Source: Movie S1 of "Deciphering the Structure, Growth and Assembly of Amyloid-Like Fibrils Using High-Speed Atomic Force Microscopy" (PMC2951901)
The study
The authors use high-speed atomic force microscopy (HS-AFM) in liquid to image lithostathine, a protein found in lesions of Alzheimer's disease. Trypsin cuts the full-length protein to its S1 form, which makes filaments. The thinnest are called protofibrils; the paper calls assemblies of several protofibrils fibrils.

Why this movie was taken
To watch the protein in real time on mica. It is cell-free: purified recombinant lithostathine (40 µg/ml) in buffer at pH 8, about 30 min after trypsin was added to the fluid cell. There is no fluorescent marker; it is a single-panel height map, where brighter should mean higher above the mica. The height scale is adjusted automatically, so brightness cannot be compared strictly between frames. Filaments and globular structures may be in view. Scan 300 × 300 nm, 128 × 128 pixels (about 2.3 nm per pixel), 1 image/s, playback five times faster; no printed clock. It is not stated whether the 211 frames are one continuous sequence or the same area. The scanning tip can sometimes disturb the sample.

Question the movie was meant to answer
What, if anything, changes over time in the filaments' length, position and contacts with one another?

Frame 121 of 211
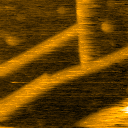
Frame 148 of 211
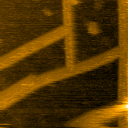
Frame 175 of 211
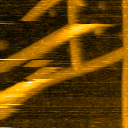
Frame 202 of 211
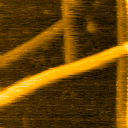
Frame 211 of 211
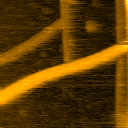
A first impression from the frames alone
A ready-made fibril loosens, tries several resting places and lies down along the bundle. Seen: the fibril grows streakier, breaks loose around frames 174–175, and occupies different positions (notes for 176–184; frame 181 shows it across the arriving filament). From about 185 a smooth ridge roughly twice as high follows the whole visible bundle, including its bend, until frame 211. Inference: long parallel contact probably outcompetes crossings and bare mica, and the bundle acts as a template that bends the newcomer. This would be association by capture of complete fibrils, forming a second layer. The tip may have freed or delivered it, and the final approach fell between scans.

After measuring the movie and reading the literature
Loose fibril ends stacked on a bundle
One finished protein fibril comes loose, is probably pushed about by the scanning probe for some ten images, touches a flat bundle twice without staying, and then lies on top of it for the rest of the movie; the authors already report the stacking, but not the role of the probe.

What limits this first: it is one event in one movie, neither other movie repeats it, and the decisive tests (raw trace and retrace lines, lower force, unscanned controls) cannot be run on this file.

The event is real. Until frame 173 a curved fibril sits in the bottom right corner. It then appears in torn segments (174-175), on bare mica (176-178), on, across and along the arriving filament (180-184), and from 185 a tall ridge follows the whole visible bundle.

The movie rescales height automatically, so I compared each structure with the vertical filament in the same frame. Both halves of the bundle are high in 27 of 27 frames from 185 and in 0 of 28 before release. Added cross-section is 13.8 and 11.2 on a narrow and a wide stretch; the loose fibril is 10.4. That fits one added fibril, with an excess that tip broadening may explain. Growth is excluded: about 300 nm in one frame, against 27-52 nm/s.

The story of a fibril testing sites and choosing the best one is not established. Stretched globules in frames 31-32 and the matching of torn frames to their neighbours show that the tip scans from bottom to top. In 174 and 175 the fibril appears ever higher as the scan rises, so it is probably being pushed, as tapping tips are known to push nanowires. In 5 of the 11 loose frames it sits still under the same tip, so not every pass moves it.

Two results go against a preference for the bundle. In 174 and 175 the fibril already lay on the left part of the bundle, and was gone from there in 176-184. In 184 it lay along the arriving filament over nearly its whole visible length, and left. The last step, downward against the push, is not special either: similar downward shifts between scans follow 174, 179 and 180, so flyback of the tip or recoil could explain it. For preference there remains only the long final stay. The claimed gradual loosening before release is not seen.

The source paper has the core. The Movie S1 legend announces the association of one fibril on top of another in the last part, Fig. 3B shows another stacking, and the Discussion mentions filaments swept by the tip, data not shown. What is added here is a caution: this stacking followed probable transport by the tip, and earlier contacts with the same bundle did not hold.

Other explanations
1. Growth on top, as in Movie S2. Against: about 300 nm covered within one frame, paper rate 27-52 nm/s, and S2 shows an advancing end. 0.02.
2. Bundle rolled up or lifted. For: the smooth ridge, added cross-section somewhat above one fibril, and lower edge 1-4 px further out. Against: similar gain on narrow and wide stretches while the loose fibril vanishes. 0.03.
3. Display scaling or saturation. Against: ratio to V jumps while A/V changes only 0.86 to 1.02, and clipping is about 1% of pixels at most. <0.01.
4. Wholly spontaneous wandering. For: 5 of 11 loose frames undisturbed under the tip, and downward moves against the push. Against: advance with the slow scan in 174-175. 0.1.
5. Long parallel contact outcompetes crossings and mica (first reader). Against: left the bundle after 174 and 175, and left A after lying along it in 184. For: 27 frames on the bundle against 1-3 at other places once loose. Not established. Templating of the bend: untested, since the fibril was curved beforehand.

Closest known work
PMC2951901 (opened) is nearest: same event, named in the legend. Left as new: evidence that the tip moved the fibril first, two earlier bundle contacts without retention, and a one-fibril cross-section balance.
PMC3045926 (opened): model of tapping-mode AFM pushing nanowires along the slow-scan direction; same mechanism, but rigid inorganic particles and no capture.
PMC7545167 (opened): septins by HS-AFM, about 80% of second-layer filaments align with the first layer; assembly from added protein, not capture of a finished filament.
PMC12912973 (opened, passages): RolA rodlets bundle by growing along neighbours; growth, not capture.
PMC7352471 (opened, passages): review that cites the source paper for elongation and stacking.

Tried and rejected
Growing streakiness: no trend. Scaling artefact: rejected by ratio to V. Growth: too fast for it. Rolled bundle: unlikely from cross-sections. Near-identical frames: none. My earlier argument that the last step was special because it went against the tip's push: withdrawn after a check. Globule tracker after frame 32: mistracked, not used. First cross-sections with one mica baseline (added about 15 on each stretch) were replaced by local baselines. Literature searches for capture of finished amyloid fibrils found nothing closer.

